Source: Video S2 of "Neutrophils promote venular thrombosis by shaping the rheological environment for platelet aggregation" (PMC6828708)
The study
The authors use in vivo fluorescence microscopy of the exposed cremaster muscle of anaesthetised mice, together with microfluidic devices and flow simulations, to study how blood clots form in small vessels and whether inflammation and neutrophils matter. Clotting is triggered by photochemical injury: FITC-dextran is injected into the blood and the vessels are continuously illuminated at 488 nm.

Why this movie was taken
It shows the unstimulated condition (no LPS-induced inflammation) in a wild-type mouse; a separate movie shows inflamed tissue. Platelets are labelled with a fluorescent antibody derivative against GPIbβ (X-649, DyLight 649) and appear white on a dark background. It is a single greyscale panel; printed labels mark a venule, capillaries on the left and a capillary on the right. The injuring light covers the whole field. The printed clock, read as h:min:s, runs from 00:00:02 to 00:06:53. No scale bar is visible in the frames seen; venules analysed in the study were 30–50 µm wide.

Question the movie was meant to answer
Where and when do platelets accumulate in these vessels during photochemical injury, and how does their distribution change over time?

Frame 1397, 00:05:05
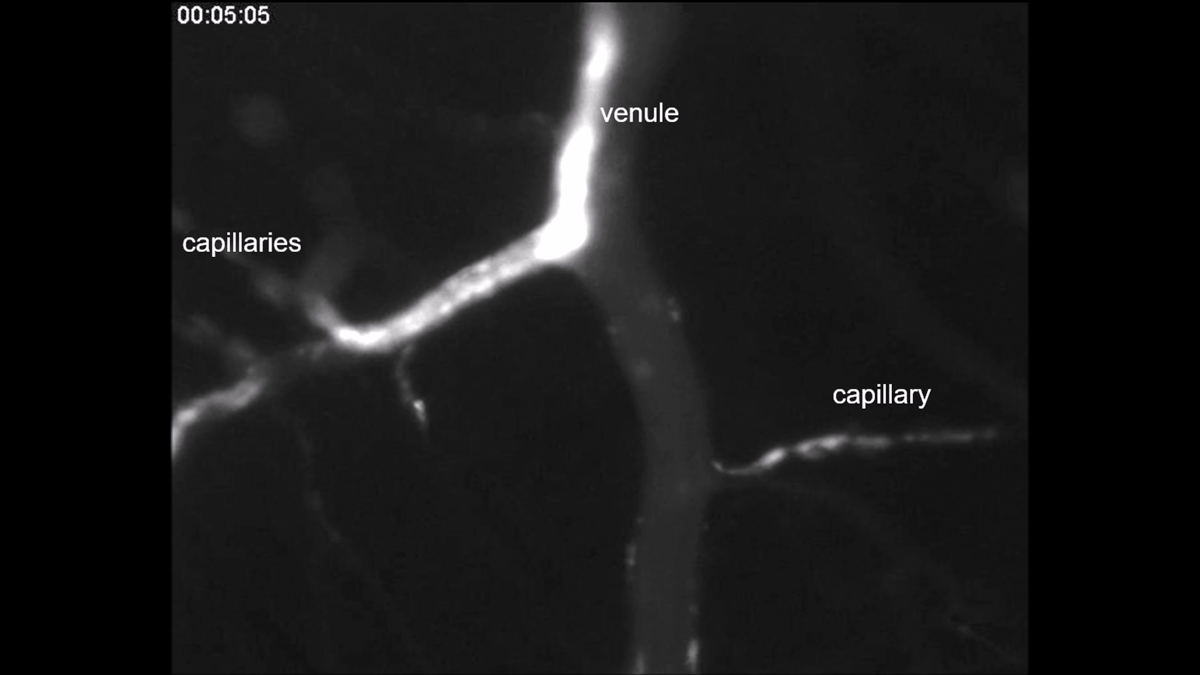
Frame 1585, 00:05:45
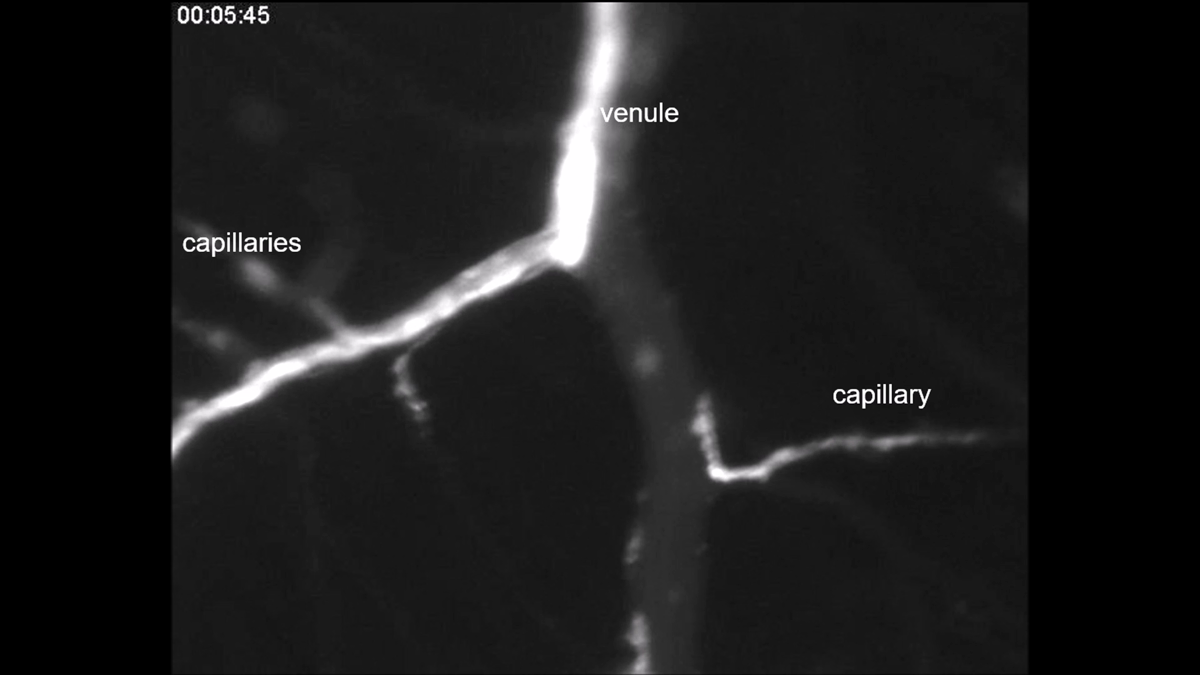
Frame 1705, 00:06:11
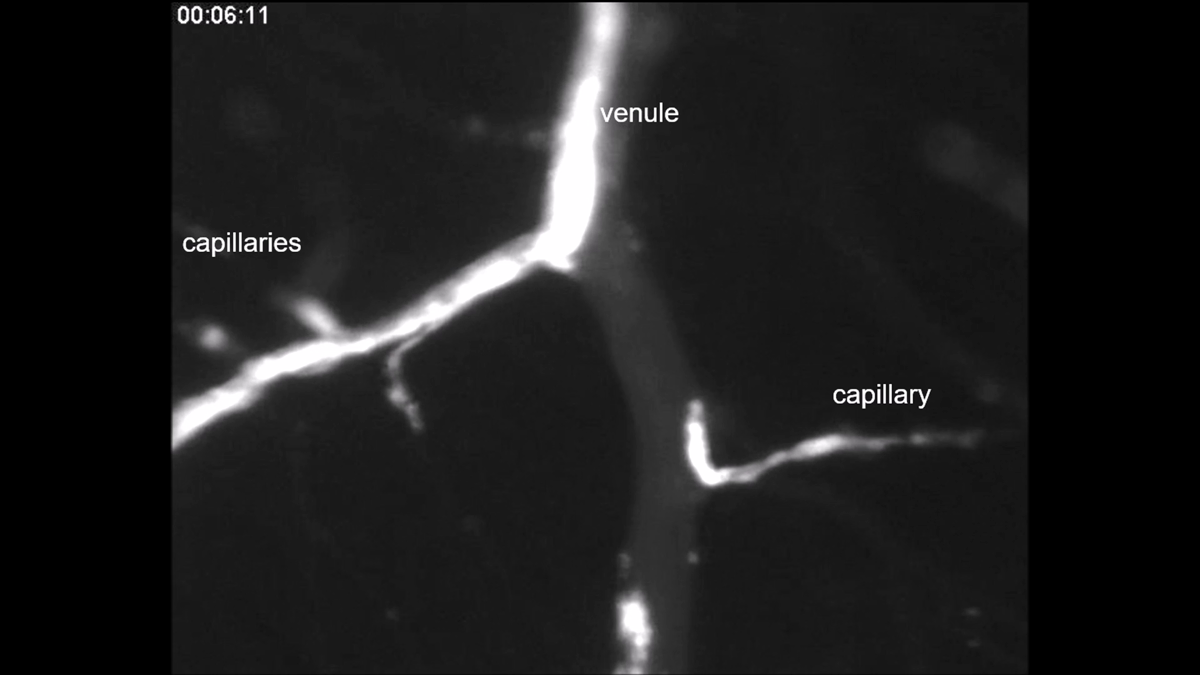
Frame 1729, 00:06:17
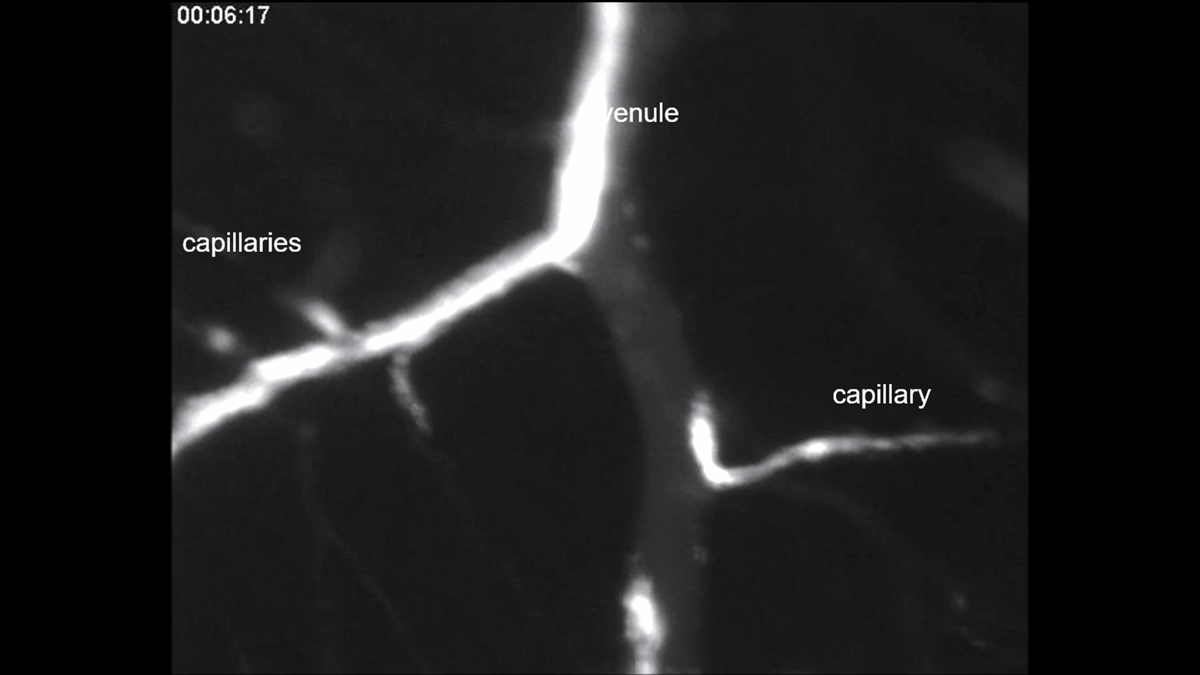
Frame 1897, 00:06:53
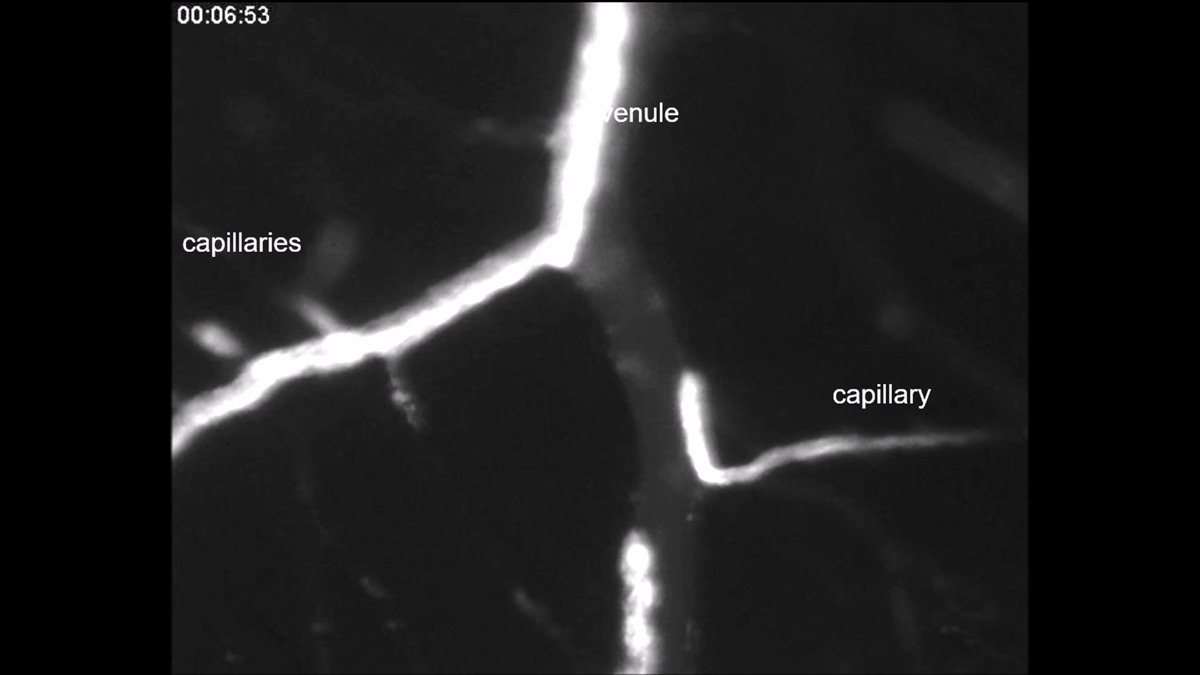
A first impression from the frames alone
Once the branch cord becomes continuous, short platelet plugs appear and stay at the outlets of neighbouring capillaries. Seen: the branch cord becomes continuous with the far-left mass by 5:45. From about 5:54 a dense plug sits in the feeding capillary just short of the cord, and by 6:06 a compact body is also present in the far-left capillary. Both remain to 6:53 instead of extending as streamers, as capillary platelets did earlier. Inference: a cord that fills much of the shared draining vessel may raise outlet resistance and slow its tributaries, so platelets queue behind it. One venous thrombus could thus spread stasis upstream through the network. The notes treat the feeding-capillary plug as a single arrival and do not link it to the other outlet.

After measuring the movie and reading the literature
Platelet plugs stop beside a clotted branch vessel
As a clot in a small vein branch becomes continuous, two of its four side vessels end up holding stationary platelet plugs, but one had held a plug long before, the other began before the join was complete, and a capillary opening onto an unfilled stretch of vein also goes still.

In this unstimulated muscle, platelets collect first at capillary mouths and are drawn out into the veins as cords. The question was whether the branch cord, once continuous, makes neighbouring capillaries clog behind it. That cause could not be tested: only platelets are visible, not plasma or red cells, and light was never restricted to the branch. The one control available went against the idea.

The late bodies are real. The gap in the cord fills gradually, from 5:30 to about 6:00. Two of the four left-side tributaries measured then hold stationary platelets to the end. In the feeding capillary a rounded body enters at 5:45, slows from about 16 px/s to about 1 px/s over 14 s, and stops. In the far-left capillary a faint body is in place by about 5:33, before the gap has closed, brightens where it sits, and later extends slightly backwards. Drift and repeated frames do not explain them.

Neither is clearly a new event caused by the join (0 of 2). The feeding mouth had held a nearly still plug for about two minutes much earlier. The far-left capillary did shed streamers, with clear-outs near frames 610 and 1100, but its motion fell about 90 s before the join.

The right capillary opens where the venule has no dense cord, yet its plug also becomes lasting and still. Further downstream a cord fills about half the venule, so this control is not clean. The lower tributary slowed only late and the parallel one not at all. That counts against a back-pressure wave at the join, and also against uniform slowing. Continued capillary clotting with patchy late slowing fits best; strong stilling of both left capillaries within about 30 s of the join keeps back-pressure possible.

Two other movies can be compared, both in inflamed tissue, and they disagree. Without neutrophils, platelet-filled capillaries spread as the trunk fills, though some filled first. With neutrophils, capillary platelets fade as the venule fills.

The authors already state that merged thrombi finally occlude venules together with their preceding capillary segments. Figure 1G stops at 180 s, and the supplement adds no tributary measurement. Searches found related ideas on drainage and spreading occlusion, not this event.

Conclusion: a real, modest late event in one field, whose outcome the paper gives in general terms. What remains is its timing and the two ways the plugs arrive; the mechanism is open.

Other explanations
1. Back-pressure from the joined cord (the first reader's reading; about 25%). For: timing within about 30 s, the incoming body stopping just at the cord, small backward growth of the far-left body, order of filling in S6. Against: earlier plug at the same mouth; far-left body starting while the gap was closing; right capillary stilling; lower and parallel tributaries not slowing at the join; opposite trend in S3.
2. Contact: the incoming body abuts the solid cord at the mouth and merges, no flow change needed (about 14%). Fits the feeding capillary; does not explain the far-left body, which sits short of the cord.
3. Focus, drift or saturation artefact (about 3%). Against: small drift and different time courses in neighbouring vessels. Saturation does affect the cord and the brightest plugs, so sizes and late motion values there are approximate.

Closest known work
Nearest opened: PMC6828708, the source paper. Same movie; reports joint occlusion of venules and preceding capillaries. Left over: only the late timing and the two modes of arrival in this one field; the upstream mechanism is untested.
PMC12411274 (passages opened): poor capillary-venous drainage lowers perfusion in aging mouse white matter; same general idea that drainage matters, different organ, no platelet plugs in the passages read.
PMC4495092 (passage opened): mouse cremaster thrombosis model; the one matching passage says nothing on tributary plugs.
PMC4907516 (abstract opening only): model in which one retinal capillary's occlusion raises the chance for its neighbours; leukocytes, not venous platelet thrombi.
A paper recalled on occlusion of cortical ascending venules and upstream capillary flow was not found; a lead only.

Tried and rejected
A misplaced right-capillary path was redrawn. A motion script failed on a key name and was rerun. Half-maximum tracking in a check was contaminated by the printed label and redone with the label trimmed. The motion measure does find motion where it is visible: far-left streamers before frame 1100 (0.29-0.63) and the incoming plug (0.153). Flow speed could not be measured: every fourth frame kept and no red-cell contrast. There is no scale bar, so speeds stay in pixels.

